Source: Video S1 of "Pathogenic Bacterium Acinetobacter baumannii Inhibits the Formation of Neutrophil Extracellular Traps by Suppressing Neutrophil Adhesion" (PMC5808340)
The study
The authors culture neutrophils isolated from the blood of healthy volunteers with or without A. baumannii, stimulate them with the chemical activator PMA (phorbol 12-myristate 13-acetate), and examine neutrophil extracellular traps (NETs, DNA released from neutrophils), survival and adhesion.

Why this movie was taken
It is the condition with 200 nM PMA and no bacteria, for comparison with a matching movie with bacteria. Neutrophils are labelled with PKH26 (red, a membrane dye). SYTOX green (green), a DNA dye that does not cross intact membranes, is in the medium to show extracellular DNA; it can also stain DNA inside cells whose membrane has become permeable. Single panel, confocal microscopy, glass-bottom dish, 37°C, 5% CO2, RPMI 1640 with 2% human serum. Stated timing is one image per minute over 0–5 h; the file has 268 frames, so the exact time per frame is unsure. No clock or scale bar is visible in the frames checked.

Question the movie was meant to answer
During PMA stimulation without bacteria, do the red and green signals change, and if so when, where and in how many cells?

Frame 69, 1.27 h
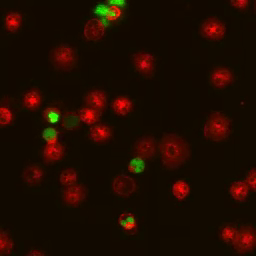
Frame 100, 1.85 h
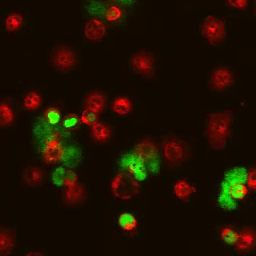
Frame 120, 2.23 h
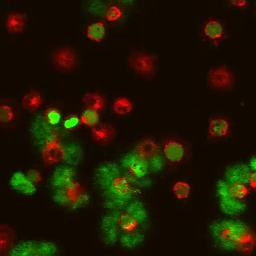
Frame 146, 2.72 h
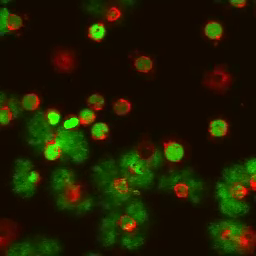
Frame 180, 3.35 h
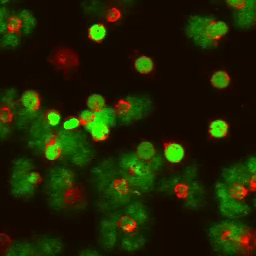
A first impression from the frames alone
Chromatin keeps loosening after the plasma membrane has become leaky. Frames: the bottom cell shows separate SYTOX lobes at 1.27 h but a nearly uniform filled interior by 1.42 h. One clustered cell goes from a lobed or C-shaped signal at 2.42–2.57 h to an almost full sphere by 3.28 h, and its upper neighbour goes from patchy at 2.57 h to even by 3.28 h. Inference: part of decondensation and nuclear mixing does not need a sealed cell, as if enzymes already bound to chromatin finish the job after ion gradients and cytosol are lost. Slow dye entry can make a cell brighter, but does not by itself easily explain lobes merging.

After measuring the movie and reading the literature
Stained DNA spreads inside already leaky neutrophils
In 11 of 12 cleanly measurable PMA-treated neutrophils the DNA dye first marked a small area and within about 25 frames filled much more of the cell, but only 3 of those 12 showed the dimming expected if the DNA itself was spreading, so slow dye entry remains possible in the rest.

A neutrophil making a DNA trap opens its lobed nucleus, lets DNA swell through the cell, and finally spills it. SYTOX green stains DNA only after the outer membrane leaks. The limit on everything below is that no permeant DNA dye was used, so the nucleus cannot be seen before it leaks.

What is seen is clear. In the bottom cell two green lobes appear at frames 64-68, join at 70 and fill the cell by 72-74; the central cell behaves alike. Of 17 cells measured, 13 at least doubled their bright area. Five had green from neighbours at onset; of the 12 clean cells, 11 at least doubled. To check for a mere brightness effect I dimmed each cell's final image to its first brightness and added noise: all 11 started smaller than that predicts. The median time to near-final area was 10 frames, about 11 minutes, in 11 cells.

Why it happens is less certain. If DNA is spreading, the first-stained patch should dim while the total rises. A moving-peak test found this in 3 of 12 clean cells, by 10-15%; the remaining nine showed none beyond 8%. Continued dye uptake could hide dimming, but a slow dye front could also explain those cells. A red-free space is present before green fills it. Of two compact leaky cells that I first took as non-expanding, one also grew 2.2-fold, leaving one. I put true spread after leakage at about 0.6.

With bacteria present the pattern was weaker, 4 of 16 clean cells, and movie 3 could not be tested.

The source paper shows hourly stills and plate totals. Its Figure S1 shows compact lobes in fixed cells at 1 h of PMA, about when the first cells leak here, but cannot say what happens after leakage.

The nearest paper opened, Neubert et al., describes the same lobe loss and filling in PMA cells as mainly passive swelling, barely affected by late inhibitors or temperature, but places membrane rupture afterwards. Trapalyzer, summarising Thiam et al., describes permeability rising gradually alongside envelope rupture and finds leaky cells of all nuclear sizes. Thiam 2020 could not be opened.

So the observation stands for the cells counted, the claim of continued loosening is partly supported, and the proposed enzyme mechanism is untested and not needed. What may be new is only the order in PMA cells: dye entry first, filling second. A permeant DNA dye with SYTOX would decide it.

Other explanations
1. Dye penetration into chromatin already spread (about 0.3). For: total green rises throughout, 9 of 12 clean cells show no clear lobe dimming, and a red-dark space pre-exists. Against: 3 of 12 dim while total rises; two round lobes beside the granules are an odd shape for a front from the membrane. The null excludes uniform brightening only, not a moving dye front. 
2. Focus change or cell rounding (about 0.1). For: rounding occurs 1-2 frames before green in some cells, and the central cell's outline changes. Against: stable ring in the bottom cell and most others. 
3. Chromatin-bound enzymes finishing the job, the first reader's mechanism (about 0.15; can coexist with real spread). For: elastase decondenses isolated nuclei. Against: untested here, and passive swelling suffices. 
4. Saturation or scaling (below 0.05): lobes at onset are below 255 and the null test passes.

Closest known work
Nearest opened: PMC6138659 (Neubert 2018, passages). Same: PMA human neutrophils, lobes lost, chromatin reaches the cell membrane in minutes, mainly passive. Differs: permeant dye, membrane rupture placed after expansion. 
PMC10285529 (Trapalyzer 2023, passages): summarises Thiam 2020 as envelope rupture with membrane permeability rising gradually at the same time; SYTOX-positive cells span the size range of unstimulated, rounded and envelope-ruptured cells. So leaky cells with compact nuclei are already known; the passages read classify stages and do not follow lobes cell by cell. 
PMC6817590 (passages): elastase decondenses isolated nuclei. 
PMC10418979 (passages): segments fuse during swelling, fixed cells. 
PMC5423591 (passages): PI entry as membrane breakdown. 
PMC7502743 (passages): actin loss is early. 
PMC7132277 (Thiam 2020): could not be opened. 
Left as new: a per-cell count in PMA cells of small stained area at dye entry followed by filling.

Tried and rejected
Largest single-pixel drop: dominated by dim edges and neighbours. Fixed-window dimming: replaced by the moving-peak test, which reduced the supporting cells to 3 of 12 clean ones; (96,102), -28%, excluded for neighbour green. Dimming in movie 2 (5 of 18, one -58%): not used, because focus and motion there can give such falls. (53,117) as a non-expanding control: rejected, it grew 2.2-fold. Red loss in lobes as proof of displacement: changes too small.

